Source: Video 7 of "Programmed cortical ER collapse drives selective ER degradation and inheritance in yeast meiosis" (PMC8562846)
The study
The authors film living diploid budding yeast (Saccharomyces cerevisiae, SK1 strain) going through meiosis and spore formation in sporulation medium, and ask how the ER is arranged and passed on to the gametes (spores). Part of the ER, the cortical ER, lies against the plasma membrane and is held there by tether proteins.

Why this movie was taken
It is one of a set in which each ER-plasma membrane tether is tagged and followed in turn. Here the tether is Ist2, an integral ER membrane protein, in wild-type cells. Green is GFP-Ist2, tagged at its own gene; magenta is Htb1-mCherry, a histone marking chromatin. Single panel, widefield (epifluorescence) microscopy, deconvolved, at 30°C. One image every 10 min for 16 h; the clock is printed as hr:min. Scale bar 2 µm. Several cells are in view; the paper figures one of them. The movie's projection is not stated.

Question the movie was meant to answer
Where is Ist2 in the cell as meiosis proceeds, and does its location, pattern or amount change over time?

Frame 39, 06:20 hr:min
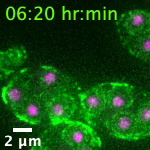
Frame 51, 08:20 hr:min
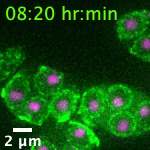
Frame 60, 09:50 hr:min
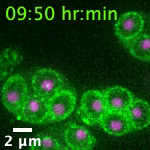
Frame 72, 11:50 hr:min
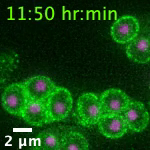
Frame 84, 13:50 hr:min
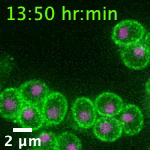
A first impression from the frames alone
Maternal clearance and collapse around the spores are separate abrupt steps, with a delay that differs threefold between mothers. Seen in frames: maternal Ist2 rim loss comes at about 08:00 (right-hand neighbour), 09:20 (central), 09:40-09:50 (lower) and about 09:30 (upper-right). The sudden packing or halo loss follows at 09:50, 10:20, 12:20 and 12:50, so the delays are roughly 1 to 3.3 h. Each step takes one or two intervals. Inference: if vacuolar lysis directly caused the collapse, the delay should be short and uniform. A variable wait ending in a sudden jump looks more like failure of a barrier, such as loss of residual plasma membrane integrity or weakening of the mother wall.

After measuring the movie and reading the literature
Spores pack together hours after mother's vacuole bursts
In all eight sporulating yeast mother cells that could be timed, leftover ER at the mother's edge disappeared first, and about 2 to 5 hours later the sac packed around the spores or the space between them suddenly brightened; what triggers the second step was not tested.

When budding yeast makes spores, the mother cell is dismantled around them. Her vacuole bursts and proteases destroy whatever lies outside the spores, including ER patches carrying Ist2. The first reader proposed that a second event, tight packing around the spores, comes later and at an irregular time, set by failure of some barrier.

The cause could not be tested: these movies carry no dye, plasma-membrane marker, wall marker or mutant, and only one timed ascus shows its vacuole directly.

The order holds in 8 of 8 asci timed. In the right-hand ascus the Ist2 rim vanishes at 08:00; at 09:50 the envelope loses 12% of its area, the nuclei draw together and the inter-spore space brightens. The lower and upper-right asci show the same brightening 2.5 and 3.3 h after rim loss, but are cut by the frame and no shrinkage could be measured. The central ascus clears at 09:20 and contracts in stages, at 10:20, 11:20 and about 12:20. Judged by the shared sign, the delays run from 1:50 to about 3:20, a 1.8-fold spread rather than threefold.

Single asci in four other movies repeat it, with delays of 2:10 (Tcb3), about 5:15 (Tcb2), 4:00 and 4:30 (Ist2). In the 4:00 case vacuole lysis accompanies rim loss. The Tcb1 movie ends before either step. The pooled 2-to-5-hour range mixes strains and imaging intervals.

The abruptness is common, not universal. A one-frame contraction was measured in three asci and seen by eye in two. Clearance was gradual in the Tcb3, Tcb2 and lower asci, and the Tcb2 ascus shrank slowly before its jump.

Loss of turgor after membrane failure is my leading inference, at about 40%. A GFP rise with flat histone signal, expected if an acidic compartment opened to the medium, is clean in one of five asci measured (Tcb3, +27%); it is small and transient in Tcb2, accompanied by red in one Ist2 movie, and absent in the other Ist2 movie and the right-hand ascus. Slow digestion reaching a mechanical threshold would give the same timing, and a variable wait cannot separate them.

The source paper reports the first step, tied to lysis in 100 cells; Figs. 2 and S2 stop before or do not time the second. The nearest work opened, a review, already states that vacuole rupture leads to ascus compaction. What remains new against it is the long, variable delay; the two Eastwood papers it cites could not be opened and may contain that too.

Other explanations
1. Slow proteolysis or dehydration reaching a mechanical threshold, no rupture (about 30%). For: staged central ascus, slow V6 shrinkage. Against: the last step falls within one frame.
2. Mother-wall weakening (about 15%). For: late and variable. Against: no swelling or bursting before the measured jumps. No wall marker, so untested.
3. Spore rolling or refocus in a three-slice projection (about 15% over all asci; cannot be excluded for upper-right and lower). Against: area, nuclear spacing and inter-spore signal change together and stay changed in the right-hand ascus; area and brightness do in V4 and V6.
4. Rim loss is not vacuole lysis. Against: V10 (1 ascus) and the paper's n = 100.
5. Global focus, chamber or medium jolt. Against: neighbours in one field step at different times. Phototoxic influence on the absolute delay cannot be excluded.

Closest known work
PMC10890087 (review 2024, opened at keyword passages) is nearest: rupture of the mother vacuole leads to digestion of incompletely developed spores and compaction of the ascus, citing Eastwood 2012 and Eastwood & Meneghini 2015. Same: compaction after rupture. Left as new relative to it: the hours-long, cell-variable delay and the often sudden end.
PMC6711709 (King 2019, opened at keyword passages): clearance of excluded nucleoporins (n = 141) and aggregates coincides with vacuole lysis. Same first step; no later compaction in the passages read.
PMC8562846 (source, opened in passages): first step only.
Eastwood 2012 and Eastwood & Meneghini 2015: not found by search and NOT opened. From memory, a lead only, the 2015 abstract links vacuole rupture with mother-cell death, altered plasma membrane and cytoplasmic clearance. They may already contain the two-step timing.

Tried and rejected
Threefold spread within this movie: rejected, it mixes the central ascus's first contraction with a different sign elsewhere. 'Each step takes one or two intervals': rejected as a rule (central staged; clearance gradual in V4, V6 and lower). Nuclear spacing as a general read-out: works in the right-hand ascus only; no step in upper-right, lost at the scale-bar mask in lower. Automated segmentation: failed in V5, V10 and V11 by merging or splitting neighbours, so those timings rest on images and box intensities. GFP dequenching: clean in V4 only, 1 of 5 boxes. Second V10 ascus: no datable jump.

